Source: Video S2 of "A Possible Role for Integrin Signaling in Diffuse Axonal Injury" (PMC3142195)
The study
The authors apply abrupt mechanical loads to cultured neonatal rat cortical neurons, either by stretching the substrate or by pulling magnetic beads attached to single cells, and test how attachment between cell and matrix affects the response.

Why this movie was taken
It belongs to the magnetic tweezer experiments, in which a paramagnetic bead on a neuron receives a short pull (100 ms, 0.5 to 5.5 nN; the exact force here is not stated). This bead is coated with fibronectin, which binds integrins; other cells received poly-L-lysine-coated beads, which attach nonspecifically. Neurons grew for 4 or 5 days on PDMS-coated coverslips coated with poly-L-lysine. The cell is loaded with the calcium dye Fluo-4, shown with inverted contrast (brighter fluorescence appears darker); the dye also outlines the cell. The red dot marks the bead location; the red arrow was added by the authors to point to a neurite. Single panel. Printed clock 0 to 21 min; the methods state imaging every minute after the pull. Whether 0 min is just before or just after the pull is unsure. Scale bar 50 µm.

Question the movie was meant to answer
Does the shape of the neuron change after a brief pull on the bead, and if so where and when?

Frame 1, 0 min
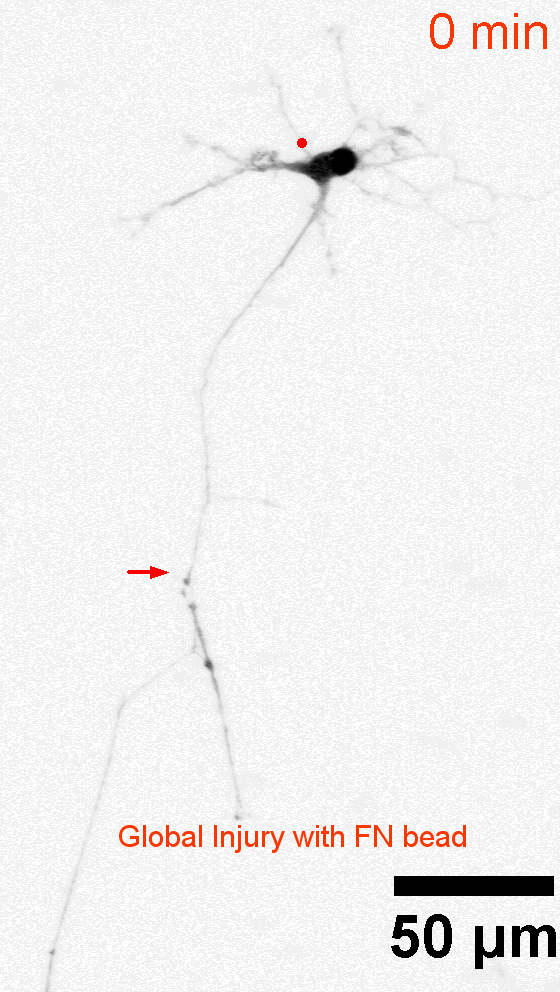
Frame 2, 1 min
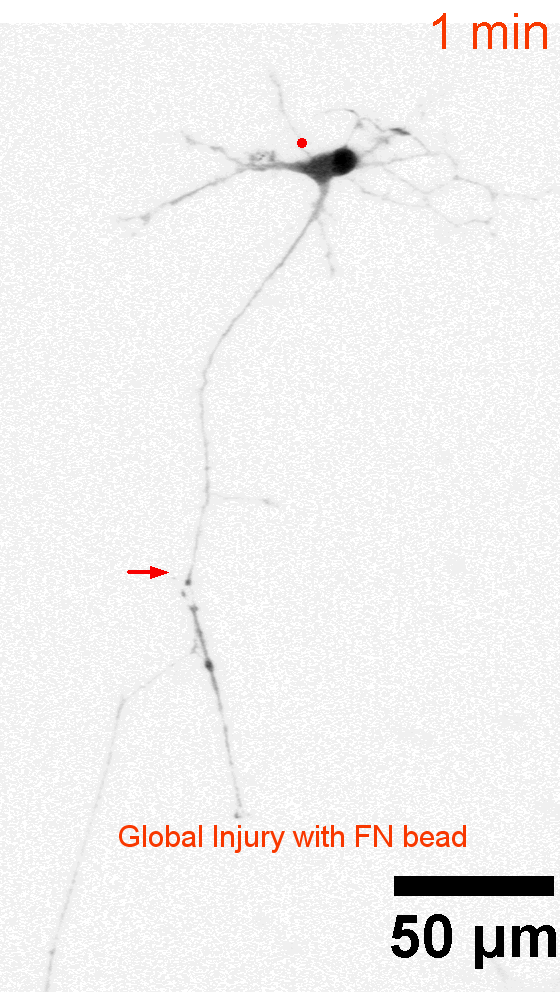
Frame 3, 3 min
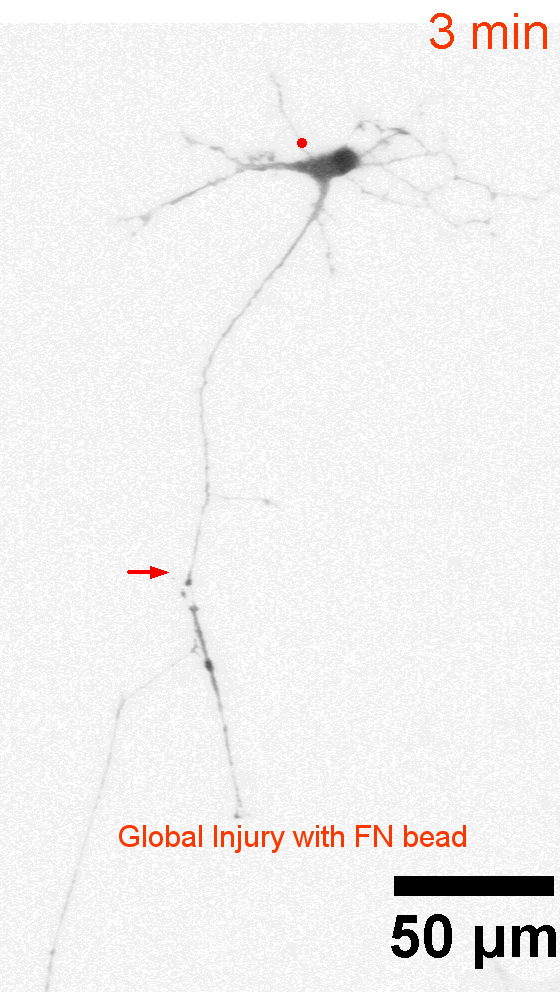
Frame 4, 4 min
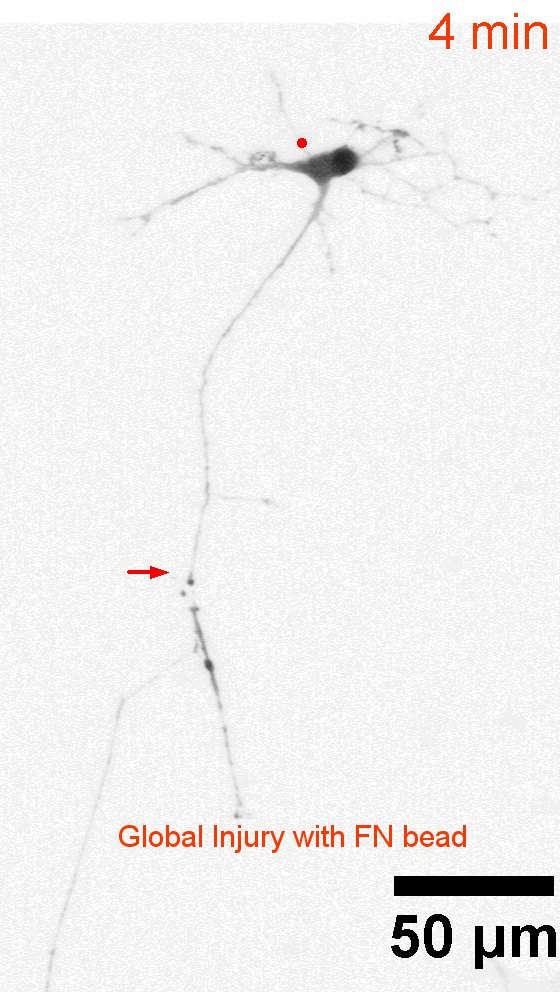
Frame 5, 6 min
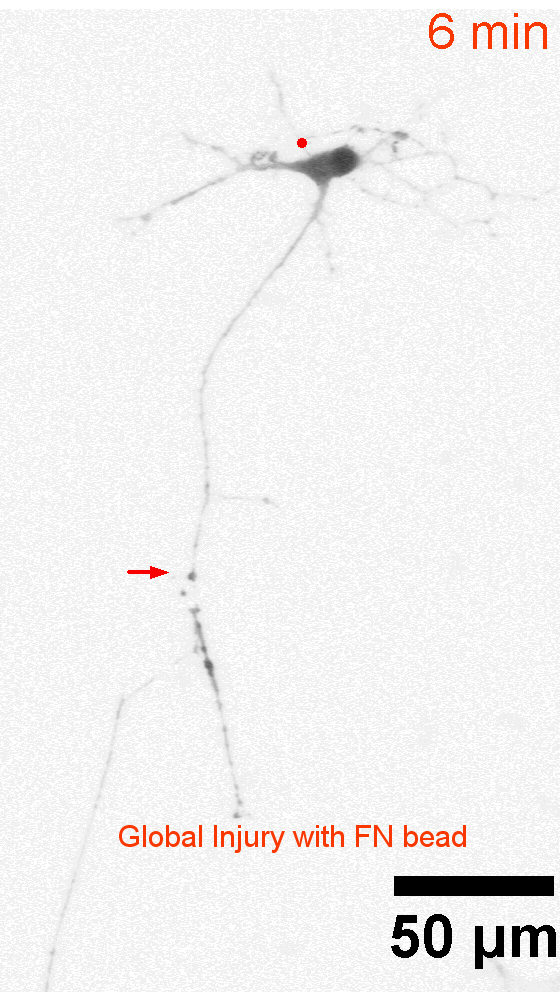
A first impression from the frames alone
The axon parts beside a pre-existing swelling far from the bead while the axon between bead and break stays continuous. Seen: swellings at the arrow and just beyond are present at 0 min; the link to the next bead fades between 3 and 6 min and the gap opens to about 15 µm by 13 min, while the long axon stretch toward the soma stays continuous. Inference: failure is set by a local weak point (thin microtubule core or poor adhesion next to a swelling) rather than by distance from the load. Swellings present at baseline might therefore predict where a neurite fails. Spontaneous degeneration of an already sick distal axon is a serious alternative, because there is no unpulled control.

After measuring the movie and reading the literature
Distant axon break sits in already beaded stretch
In one neuron, after a brief tug on an attached bead, the long neurite came apart about 140 µm away at a spot that was already beaded while the stretch leading to it stayed connected, but a side branch broke about 11 µm from the nearest swelling, so one cell cannot show that swellings decide where breaks happen.

The claim that existing swellings decide where a neurite breaks cannot be tested here: there is one fibronectin-bead cell, no unpulled movie and no marker of microtubules or adhesion. What could be measured does not favour it.

A neuron with a fibronectin-coated bead beside its cell body was pulled briefly. Its long neurite later came apart far away, among beads already present in the first image. That observation holds, in one break of one cell. The bead at the arrow is 141.6 µm from the red dot. The two short links next to it start at 26 and 19 and reach the empty-field range (12.3 ± 1.4) between 6 and 9 min. The soma-side end then withdraws 12.5 µm while the middle bead stays in place; the gap to that bead is 14.6 µm at 13 min. The stretch toward the soma keeps its signal and gains new beads. Drift is negligible, but frames repeat under advancing labels and Figure 3J appears to show the same states later, so absolute times are insecure.

Against the weak-point idea, the one other mapped distal break, in a thin side branch, opened about 11 µm from the nearest baseline swelling. Three of six baseline peaks flank the long-neurite break; the links between the other three held, one only faintly. About a quarter of the path lies within 5 µm of a peak. Thinness does no better: the side branch opened at its dimmest spot, yet the long neurite kept three spots about as dim as its broken links. Distance is not irrelevant either: a neurite near the bead was lost by 3 min, leaving a curled remnant.

I prefer cell-wide injury followed by delayed disconnection and bulb retraction, with the break site unexplained. Cause and contraction are inferred; the paper's Rho-kinase inhibitor result concerns swelling in stretched cultures. Earlier degeneration of the distal segment remains possible. Unpulled controls in the paper show no injury over 60 min, but not in a neurite already beaded.

The paper already reports failure far from the soma, swellings up to 150 µm from the pull, and retraction at this arrow, and shows this cell in Figure 3J. Figures S4 to S8 were also opened. Swelling before fragmentation is known elsewhere. Video S3, the only other usable movie, does not repeat the finding: its clearest swelling stays connected. What remains is a question for many neurons mapped before pulling.

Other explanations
1. Pre-existing swellings mark the weak point (first reader), about 20%. For: 1 of 2 mapped distal breaks lies between baseline beads, flanked by 3 of 6 detected peaks. Against: the side branch opened about 11 µm from the nearest baseline swelling, at its origin; the two links between the three outer peaks (498-531, 531-604 px) held, although 531-604 was faint at the end (15; empty field 12.3 ± 1.4); the brightest swelling did not part; 24.7% of the traced path lies within 5 µm of a baseline peak, so one coincidence is weak. The link at 467-498 px cannot be scored, because the receding cut edge lowers it from 13 min.
2. Distal segment already degenerating, about 20%. For: beads and dim links in the first image, distal fragmentation, no certain pre-pull frame. Against: near-bead loss and new beads on smooth axon after the start; no injury over 60 min with field alone or beads alone (S6, S7). Those examples do not show a neurite already beaded like this one, so they only weaken this rival.
3. Already parted at 0 min, or a separate neurite in contact, about 5%. For: beads slightly off axis, weak links. Against: links at 26 and 19 above empty field at baseline, lost later; neighbouring glow may contribute.
4. Drift, focus or display artefact, under 2%. Drift negligible; slight blur after 13 min and repeated frames affect timing, not the gap.

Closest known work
Nearest: PMC3142195 (source, opened): the same cell, with distant swelling, mechanical failure and retraction. What is left as new is only the unproven suggestion that baseline swellings mark the break.
PMC7886671 (opened, passages): review; axons form varicosities within seconds of fluid pressure, and it cites Nikic et al. 2011 (EAE), where varicosities precede fragmentation and some recover. Same: swelling can precede fragmentation without always leading to it. Differs: fluid or inflammatory stress, no bead pull.
PMC9494812 (opened, passages): flow injury of human axons, swellings and axotomy. Differs: no baseline predictor in the passages read.
PMC8785443 (opened, passages): rapid varicosities from compression more than stretch; mentions microtubule breakage. Differs: induction, not break site.
PMC6952388 (not opened, abstract only): lost attachment leads to axon breakage in C. elegans. Differs: organism and chronic strain.

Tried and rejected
First link measurement returned zeros because the alpha channel was included; redone on RGB. Soma intensity as calcium readout rejected: its maximum is at 255 in every frame. My earlier reading that the long neurite parted at its thinnest point was dropped: three spots at least as dim as or similar to the broken links survived. Fluorescence is only a proxy for calibre. Arc windows in a check were approximate; a check uses corrected distances. Video S3 as a test: too dim early. The pull cannot be placed before or after 0 min; the loss of the near-bead neurite after 0 min makes a pre-pull first image plausible, not shown.

